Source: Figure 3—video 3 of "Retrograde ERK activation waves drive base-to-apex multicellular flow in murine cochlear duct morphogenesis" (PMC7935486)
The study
The authors culture cochleae dissected from mouse embryos and use two-photon live imaging, inhibitors and modelling to study ERK activity and cell movement while the cochlear duct elongates, bends and coils.

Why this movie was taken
It is one of the inhibitor assays, done at embryonic day 12.5. Cyclopamine (30 µM), an inhibitor of Sonic hedgehog signalling, was added immediately before time zero; negative times are before the drug, and a "Cyclopamine" label is seen in the last frame. The mice express a FRET biosensor for ERK activity ubiquitously, in the cytosol. Colour (blue, white, magenta) gives the FRET/CFP ratio, i.e. ERK activity level; brightness gives fluorescence intensity. The text does not say which end of the colour scale is high (magenta is probably high, blue low). Single panel, a view at the floor plane of the duct. One image every 12 min; printed clock from −600 to 996 min. Scale bar 50 µm.

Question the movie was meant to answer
Do ERK activity and tissue movement in the cochlear duct differ before and after cyclopamine, and if so, when and where?

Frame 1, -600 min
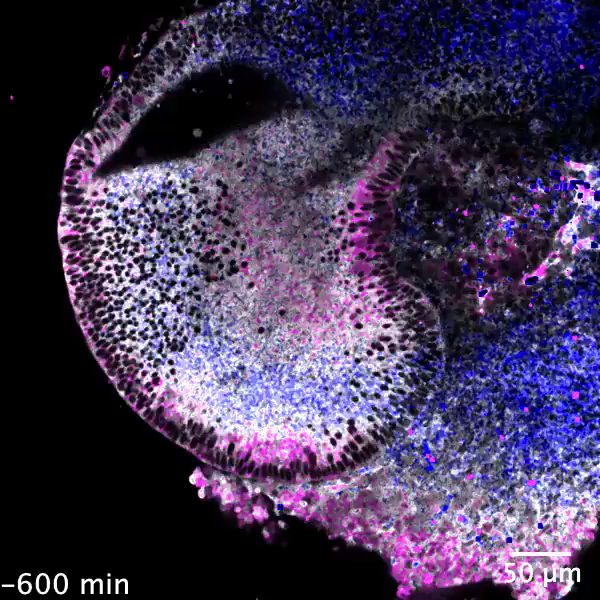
This is the cochlear duct of a day-12.5 mouse embryo in culture: a closed tube of pseudostratified epithelium, surrounded by mesenchyme where the dissection left it in place. The ERK biosensor stays in the cytosol, so nuclei appear as dark holes. Tall wall cells are cut lengthwise around the rim, while the section grazes the floor, crossing nuclei in some areas and mostly nucleus-free, probably apical, cytoplasm in others. The dark cleft is probably lumen.

At this age the duct lengthens and begins to coil through growth, cell rearrangement and collective movement. In other epithelia, travelling ERK activity can coordinate cell contraction and migration. Sonic hedgehog, supplied largely by neurons of the developing spiral ganglion, acts on the duct through Smoothened, which cyclopamine blocks. The test is whether ERK patterning and cell movement need that input.

Ten hours before the drug, ERK activity is already uneven, assuming magenta is high. It is raised in the inward-facing wall and in a patch along the opposite rim, but lower across much of the floor between them. Much of the mesenchyme reads low, whereas loose tissue at the cut margin reads high, possibly a wound response. One frame cannot show whether these domains move.

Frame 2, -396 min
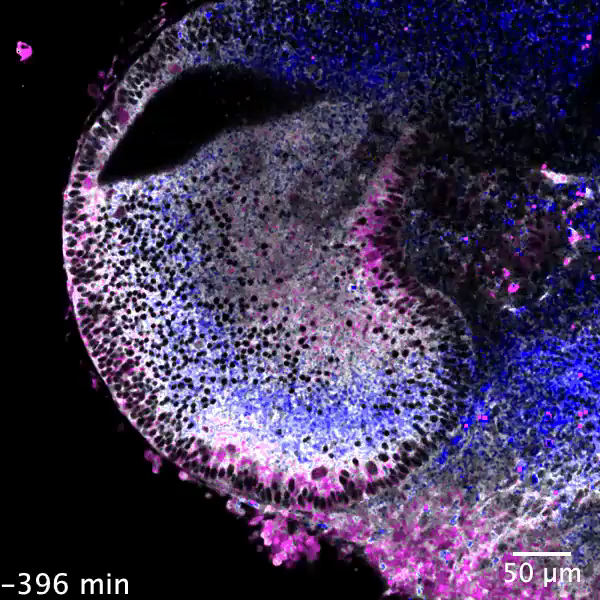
Over these 204 undrugged minutes the duct keeps extending and bending. Its rounded, probably apical, end advances about 25 µm into the mesenchyme, roughly 7 µm per hour, while the inner-wall bend and the lumen cleft shift far less, so this is not simply whole-explant drift. Growth and collective cell flow probably both contribute.

Proliferation is visible: large rounded cells on the luminal side of the wall, at the tip and beside the cleft, lack a dark nucleus. They are probably in mitosis, when the nuclear envelope breaks down and lets the sensor fill the cell; pseudostratified epithelia divide at the apical surface. Their high ratio may not be ERK, since mitotic kinases can affect such sensors.

ERK activity stays high in the inner wall and tip rim, with the low floor domain between them, so the pattern travels with the growing tissue. The central floor reads lower, but newly visible nuclei there suggest a shifted section or nuclear movement.

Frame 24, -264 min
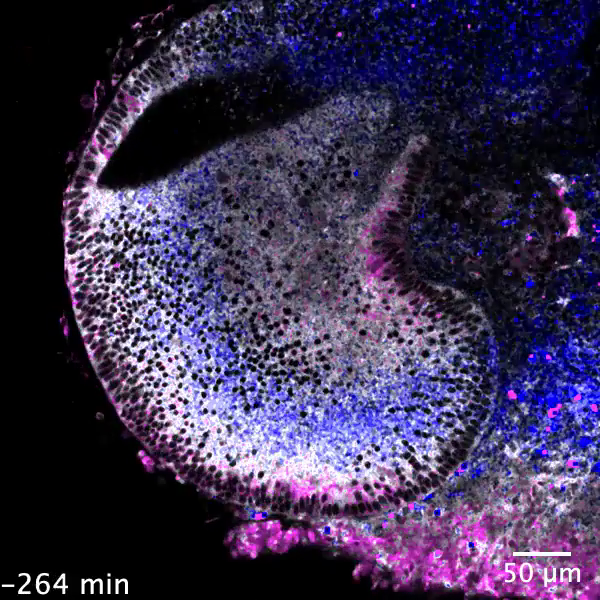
The undrugged duct elongates by a coherent flow of its epithelium toward the tip. Cells of the outer floor and outer rim stream along the curve at about 12–17 µm per hour, slowing to 5–9 µm per hour as they enter the tip, whose mesenchymal edge gains about 20 µm in 132 minutes. The wall beside the lumen cleft and the inner-wall bend move much less, and the smooth outer contour hides how fast cells slide within it. Collective flow is therefore seen directly; division probably adds to it, but its share cannot be measured here.

ERK keeps its large-scale layout: the inner wall stays high, and the low floor domain shifts tipward with the cells. Along the rim, however, a shallow ERK peak moves baseward, from below the outer wall toward it, while the cells there flow tipward, and a second one forms nearer the tip. The activity must therefore pass between cells rather than ride with them. In cultured kidney epithelium, cells also migrate against ERK waves (PMC7892579).

The large rounded cells at the tip disappear within tens of minutes as others appear, which supports brief mitotic rounding and suggests that their high ratio is not part of the stable ERK pattern.

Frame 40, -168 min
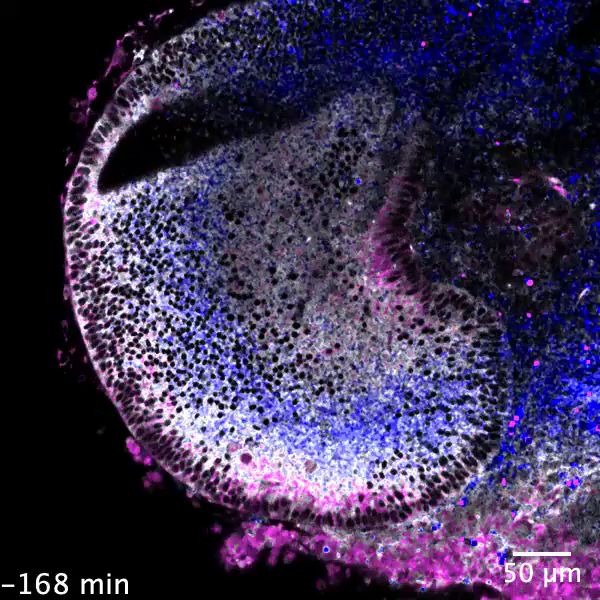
The undrugged duct keeps elongating through steady tipward flow. Outer-rim cells move at about 13–17 µm per hour, while the tip edge gains about 11 µm in 96 minutes and the lower rim bulges outward by a similar amount. The inner-wall bend and the wall beside the cleft move much less, so the outer, longer side of the curve supplies most of the tissue reaching the tip; this difference between the two sides probably also deepens the bend. The lumen cleft narrows, through either real closing or a shifted section; more nuclei in the floor and a fainter upper inner wall favour some shift.

The ERK layout holds: high at the inner bend, low across the floor domain that moves with the tip, and high along the rim. The main rim peak strengthens and shifts baseward by roughly 30 µm, to about halfway round the lower rim, as cells beneath it move the other way. This is slow retrograde ERK propagation, and the earlier, weaker peak continues ahead of it toward the outer wall.

Several large rounded, nucleus-free cells reappear beside the main peak, probably a new group entering mitosis.

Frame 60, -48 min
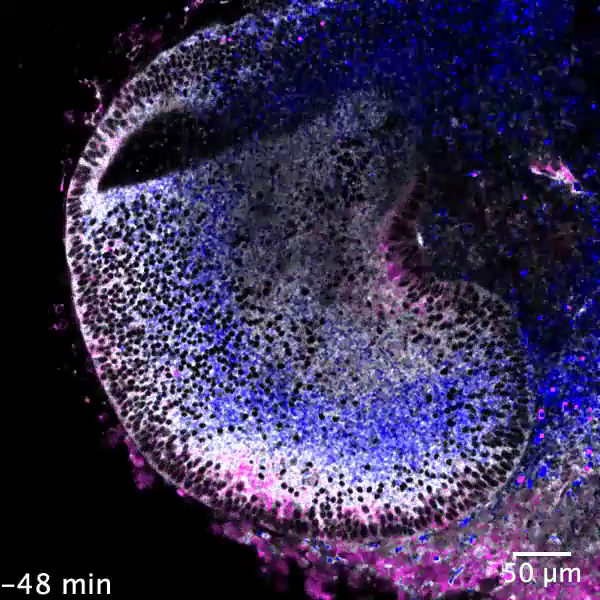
The undrugged duct keeps elongating and curling, with slightly faster cell flow. Outer-rim cells stream tipward at about 15–18 µm per hour and the tip edge advances about 20 µm in 120 minutes, near 10 µm per hour. The inner-wall bend shifts about 10 µm the same way, and the wall beside the cleft moves at well under half the rim speed. The cleft shortens, the upper inner wall fades and more nuclei appear in the outer floor, so the section is probably drifting a little as well.

The low-ERK floor domain follows the tip and looks more continuous. The high rim peak behaves differently: it strengthens and stays near the same place, creeping slightly baseward, although the cells under it are carried some 30 µm tipward. High-ERK cells have not simply been left behind; cells further back must switch ERK on as those passing tipward switch it off. Relative to the cells, activity therefore still travels toward the base.

The high-ERK part of the inner bend shrinks and dims, while what remains is as high as before. Baseline flow and ERK pattern therefore vary before cyclopamine, which any drug effect must exceed.

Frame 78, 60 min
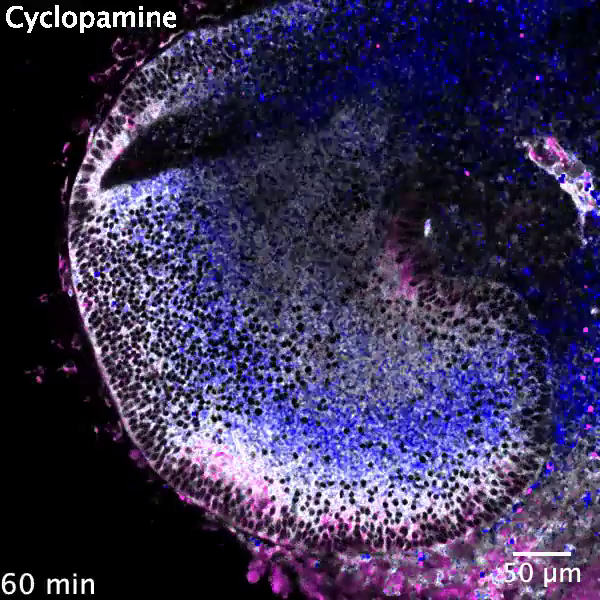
In its first hour under cyclopamine the duct keeps extending and curling, with no loss of movement at drug addition. Cell flow is in fact at its fastest: outer-rim cells move tipward at about 17–21 µm per hour just after time zero, against 14–20 in the hour before. The tip edge advances about 20 µm in 108 minutes, and the inner-wall bend moves about 10 µm the same way. Because the rise began before the drug, it is probably not a response to it.

ERK activity also keeps its layout. The low floor domain travels with the tip, and the rim stays high. The strong rim peak now advances baseward by roughly 30 µm, against the cell flow, and softens slightly, continuing the retrograde shift seen before the drug. The inner bend dims further and the cleft narrows, as expected if the section is still drifting.

This does not show that the duct is independent of Sonic hedgehog. Blocking Smoothened acts largely through Gli-controlled transcription, so existing proteins could probably sustain ERK signalling and movement for hours.

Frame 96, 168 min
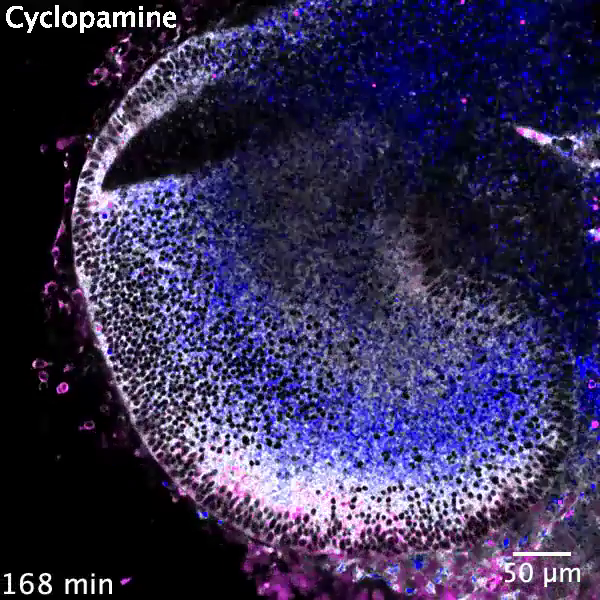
In the third hour of cyclopamine, the duct still elongates and curls. Outer-rim cells flow tipward at about 13–20 µm per hour, back at the undrugged rate, and the tip edge advances about 20 µm in 108 minutes. A few micrometres of that gain come from a sudden shift of the whole explant between 84 and 96 minutes. The machinery that moves the cells therefore persists, probably because they still hold the proteins made before Smoothened was blocked.

The low-ERK floor domain follows the tip. On the rim, the older high peak stops advancing and remains toward the outer wall, while a second high patch switches on about 100 µm tipward of it. This looks like the start of a new ERK pulse near the tip, not a spread of the old one, because the rim between them dips.

At the inner bend, the high ratio is lost, mostly between 84 and 144 minutes, falling to intermediate. This could be an early loss of ERK activity, but the high area had been shrinking since before the drug, and the drop follows the explant's shift, with a dimmer bend and a wider cleft afterwards, so attribution to cyclopamine is unsafe.

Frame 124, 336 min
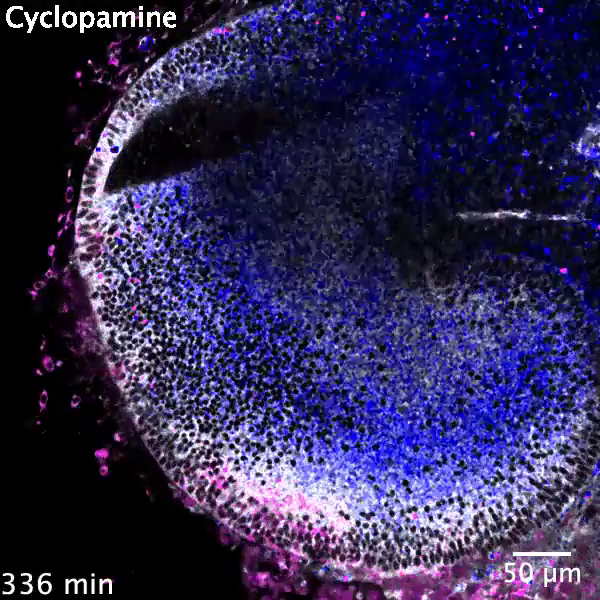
The duct is still growing and curling more than five hours into cyclopamine. Outer-rim cells keep flowing tipward, at about 12–17 µm per hour, easing toward 13 by the end. The tip gains at least 22 µm in 168 minutes before leaving the field, and the lower rim bulges outward about 10 µm.

Retrograde ERK propagation also continues. The pulse that began near the tip strengthens, peaks around 300 minutes and advances baseward by roughly 55 µm, about 20 µm per hour, against the cell flow. At 276 minutes two high patches coexist, the old one toward the outer wall and the new one tipward of it; the old patch then fades as the new one flares. Behind the pulse, the tipward rim falls to intermediate, as expected once a peak has passed, so this fall need not mean drug-driven loss.

The inner bend meanwhile drops from intermediate to low, and the low floor domain spreads. Loss of Hedgehog-dependent gene products could be narrowing ERK activation there. However, floor and bend have been declining since before the drug, the cleft widens and new mesenchymal structures enter view, so section drift remains an alternative.

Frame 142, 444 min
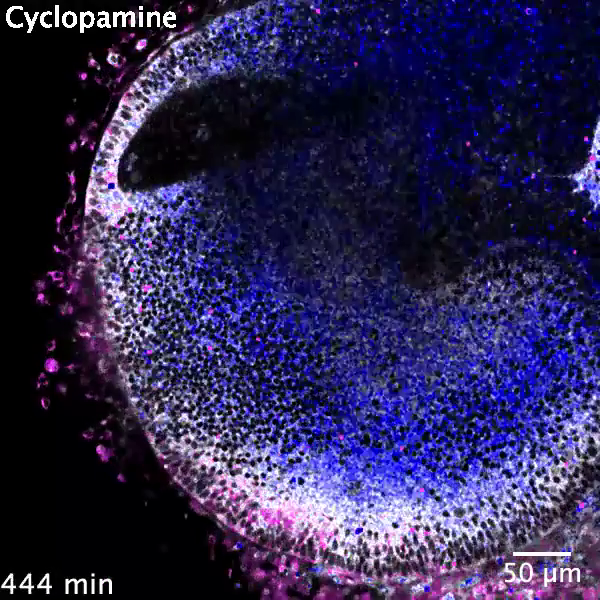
More than seven hours into cyclopamine, cell flow is slowing. Outer-rim cells still stream tipward, but at about 10–12 µm per hour, below the 14–20 of the undrugged duct, and now at similar speed all along the curve. The wall beside the cleft moves only a few micrometres and the lower rim bulges about 7 µm further into the mesenchyme; with the tip out of view, elongation cannot be measured. A delayed effect of Hedgehog loss is possible, and so is simple ageing of the culture.

ERK still propagates. The main rim pulse fluctuates but ends roughly 40 µm further baseward, toward the outer wall, and a new patch switches on behind it near the tipward rim from about 372 minutes. The outer wall beside the cleft also rises briefly near 384 minutes, with no visible spread. The machinery that starts pulses and passes them baseward therefore works despite more than six hours of drug.

The low floor domain broadens and the inner bend stays low. Hedgehog loss could contribute, but a bright mesenchymal strand disappears stepwise, the wall section thickens and more floor nuclei appear, so the section is probably still drifting.

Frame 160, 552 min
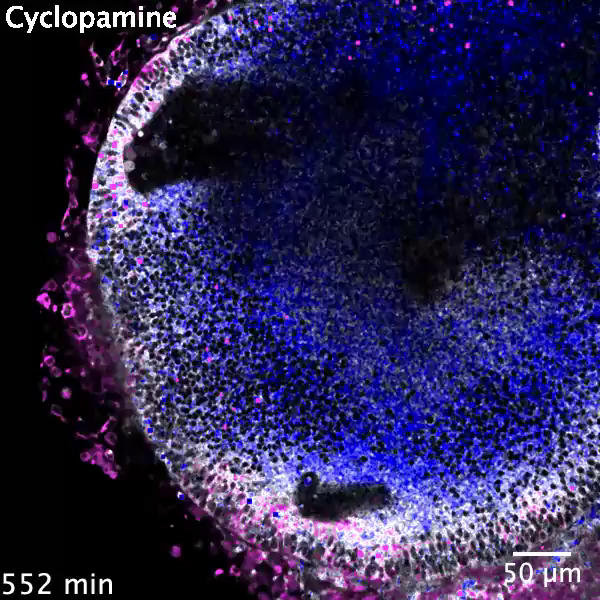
More than nine hours into cyclopamine, a second luminal space opens beside the outer rim. It starts as a small dark pit in the nucleus-free strip between floor and rim, grows slowly, and then lengthens abruptly between 528 and 552 minutes into a slit about 80 µm long. Lumen appearing here supports the earlier reading of that strip as apical cytoplasm. The sudden step coincides with changes in the outer wall section and the mesenchyme, so the imaging plane probably crossed the apical surface as the tissue shifted or bent; true lumen swelling is possible, but the drug need not cause it.

Cell flow toward the tip continues at about 8–10 µm per hour, roughly half the rate around drug addition, so collective movement is weaker but not stopped even though the lower rim no longer bulges measurably.

ERK activity keeps its high rim and low floor. The older pulse stays toward the outer wall and fades, while the newer one, some 100 µm or more tipward, strengthens and drifts baseward by about 35 µm. The strongest patch thus jumps tipward because one pulse replaces another, not because activity spreads that way. The inner bend stays low.

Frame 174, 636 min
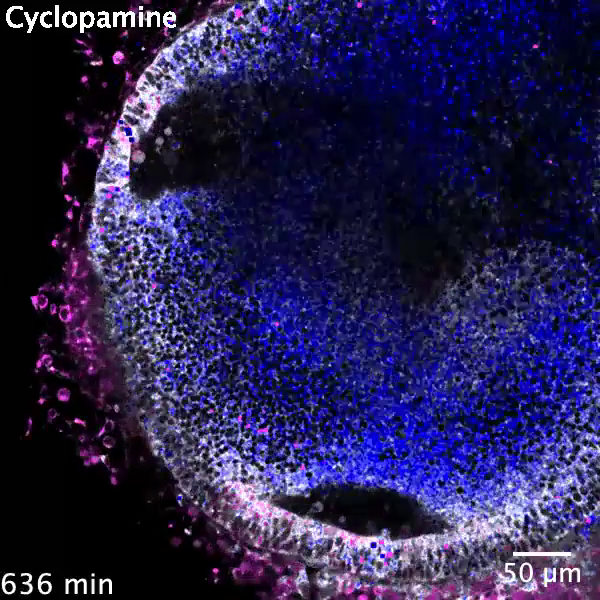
Cell flow toward the tip weakens sharply: by the end of this interval it is down to about 4–5 µm per hour, a quarter to a fifth of its rate around drug addition. The duct is losing the movement that carried its tissue forward, as a delayed effect of Hedgehog loss or as the culture ages.

The second luminal space now proves to be a substantial part of the duct cavity: it lengthens from about 85 to 150 µm, mostly after 576 minutes, and gains a sharp, lens-shaped outline. The tall rim cells bordering it are cut lengthwise, so this edge is their apical surface. A few pale, rounded bodies inside, like those in the first cleft, are probably shed epithelial cells. Gradual widening fits the floor tilting or sinking out of the imaging plane; fluid-driven swelling is possible but would be expected to push the rim outward, and it barely moves.

The newest ERK pulse no longer travels. It peaks beside the slit around 564–612 minutes and then fades in place, while the older patch toward the outer wall dims. Pulse advance and cell flow therefore fail together, which fits two processes that depend on each other, though it does not show which failed first. The floor beside the rim stays low.

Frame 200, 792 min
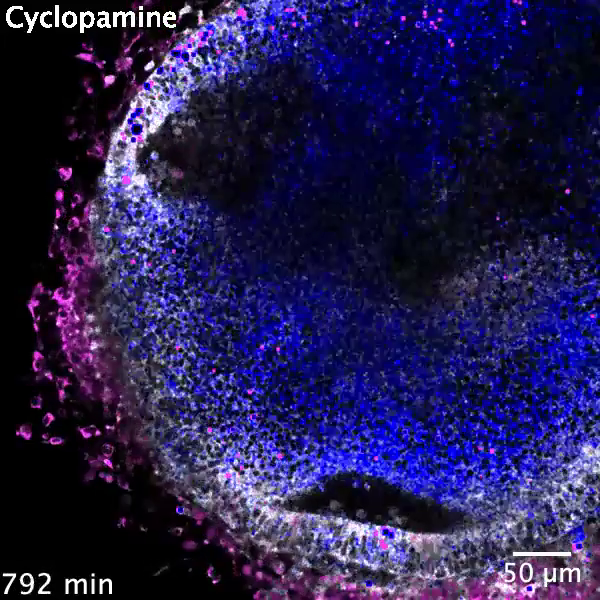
Collective flow in the duct dies away. Rim and floor cells move tipward at only about 4 µm per hour at first and about 2 µm per hour by the end, little more than the jitter of the explant.

The second luminal space stops expanding: between 636 and 792 minutes it stays about 150–160 µm long while sliding 10–25 µm tipward, part of which the residual flow explains. Continued fluid-driven swelling therefore looks less likely than a changing section. The first cleft meanwhile shrinks to a wedge as its sharp floor edge blurs, so the two cavities are not inflating together. The outer contour of the lower rim barely moves.

Rim ERK rises briefly beside the slit around 660–684 minutes, in place, then subsides to intermediate by 732 minutes and stays there. No pulse advances baseward. The low domain now reaches into the outer floor, and the inner bend fades further. Weakening of ERK after prolonged Hedgehog blockade is possible, but less secure with this section change. The multiplying isolated dots of extreme ratio are probably noise, not single-cell ERK pulses.

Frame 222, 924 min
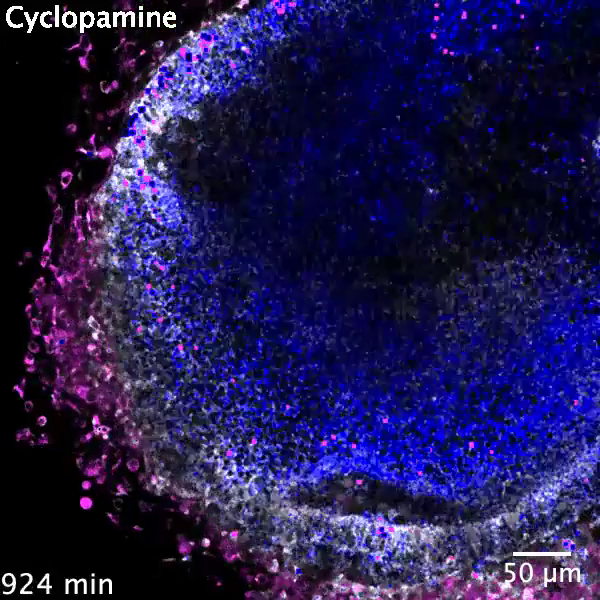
More than 15 hours into cyclopamine, the duct has become almost motionless: rim and floor cells show about 1 µm per hour of net tipward movement, no more than the jitter. The lower outer contour is still too. The tip is out of view, but the flow that supplied it has stopped here.

ERK activity in the rim sinks from intermediate toward low, with no clear flare since about 684 minutes. Earlier pulses passed a given stretch of rim roughly seven hours apart, so four quiet hours alone would not prove that pulsing has ended; the overall fall, with no new pulse starting near the slit, is more telling. Loose cells at the cut margin keep a high ratio throughout, so the sensor can still report ERK. The outer wall beside the first cleft drifts lower, and the floor remains low. Fading Hedgehog-dependent signalling could explain this, as could culture ageing or the changing section.

The second luminal space grows shallower as its interior fills with faint signal, mostly after 852 minutes. The first cleft hazes over too, and the inner bend spreads into a diffuse patch. This probably means epithelium is tilting back toward the imaging plane, although partial lumen closure is possible.

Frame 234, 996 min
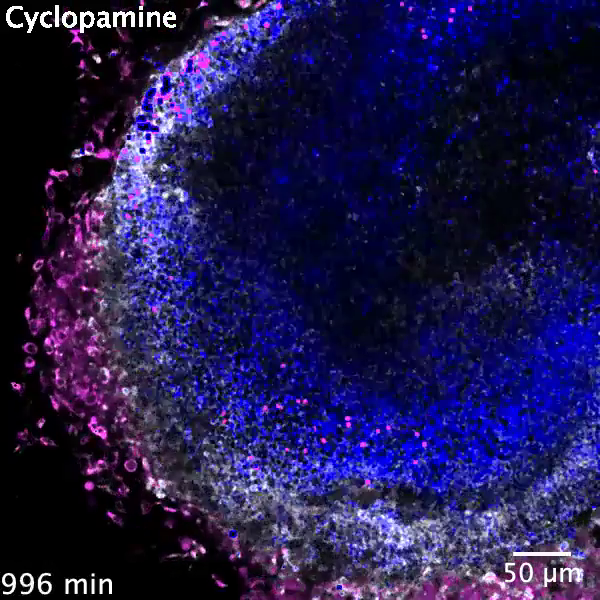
Sixteen and a half hours into cyclopamine, the duct remains nearly still and ERK activity keeps its reduced layout: the rim is intermediate to low, the floor low, and loose cells at the cut margin still high. No flare returns, so the rim has now been quiet for about five hours, and no net cell flow resumes along it. Declining Hedgehog-dependent signalling remains possible, but so do culture ageing and the changing section.

The second luminal space becomes shorter and hazier, and from about 960 minutes the crisp apical edge of the rim turns ragged. Epithelium is probably still tilting through the imaging plane, though partial lumen closure would look similar. A few pale rounded cells at the luminal edge of the outer wall may be dividing. The lower rim contour stays almost still.

Overall, extension and baseward ERK pulses continued for hours after the drug. Cell flow then fell in step with the pulses, from about 20 µm per hour near time zero to 10 by seven hours, 4–5 by eleven and almost none by thirteen. A delayed effect of Hedgehog loss fits, but without a vehicle control this movie alone cannot prove it.

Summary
The embryonic cochlear duct is a closed pseudostratified epithelial tube that lengthens and coils through growth and collective cell movement. Hedgehog signalling through Smoothened is one candidate input, and ERK activity is a candidate coordinator of movement.

Before the drug, cells of the outer rim and floor streamed tipward at about 12–20 µm per hour while the tip advanced about 7–10 µm per hour. If the ratio scale is read correctly, ERK was high at the inner bend and along the rim, and low in a floor domain that moved with the cells. High peaks on the rim travelled baseward, against the cell flow.

After cyclopamine, flow was unchanged for about four hours, fell to about 10 µm per hour by 400 min and 4–5 by 640 min, and was almost absent after 800 min. Baseward ERK pulses continued until about 540 min; the last stalled, faded by about 700 min and was not replaced. A second lumen section opened at 552–636 min and hazed over by 996 min, probably because the tissue tilted through the imaging plane.

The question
Yes, both differ, but late rather than at drug addition. Movement and the ERK layout are alike at −48 and 60 min, and flow and retrograde pulses persist at 336 min. Along the whole visible rim and floor, flow then declines from about 340 min and ends by about 800 min; pulses stop advancing at 552–636 min, and by 996 min the rim has lost its high patch. This fits delayed loss of Hedgehog-dependent signalling. An untreated duct in the same study still flowed at about 12 µm per hour after 20 hours of recording, when this one, equally long recorded, had slowed to about 8–10; no control covers the near-complete arrest that followed. Ratios in rim and floor also drift down in that untreated duct, and floor decline here began before the drug, so the general fall in ratio is not specific. The section drifted, the tip left view after 336 min and no vehicle control is shown, so a drug cause is supported, not proved.

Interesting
1. Rim ERK peaks ran baseward at roughly 13–20 µm per hour while cells ran tipward, and recurred about every seven hours at one place. Peaks also run from tip to base in an untreated duct of the same study, and in cultured kidney epithelium cells migrate against ERK waves (PMC7892579). ERK relay and cell movement may drive each other. Confidence is high for direction, moderate for recurrence. MEK inhibition, and local stretching or myosin inhibition during imaging, would test the coupling.

2. Rounded luminal cells, probably mitotic, showed high ratios, some beside the rim's high patch (−168 min). In mouse skin, spreading ERK activation is linked to G2/M progression (PMC4337632), so ERK might promote division here; alternatively, mitotic kinases might phosphorylate the sensor. Mitosis is likely; the cause of the ratio is uncertain. A histone reporter, MEK inhibition and a non-phosphorylatable sensor would separate these.

3. Loose, high-ratio cells accumulated outside the outer wall, mostly after time zero: sparse at −600 min but a thick layer by 996 min. They may be mesenchymal or immune cells responding to dissection. Accumulation is clear; identity is a guess. Lineage markers, tracking with MEK inhibition, and vehicle-treated explants would show what they are and whether ERK or cyclopamine affects them.

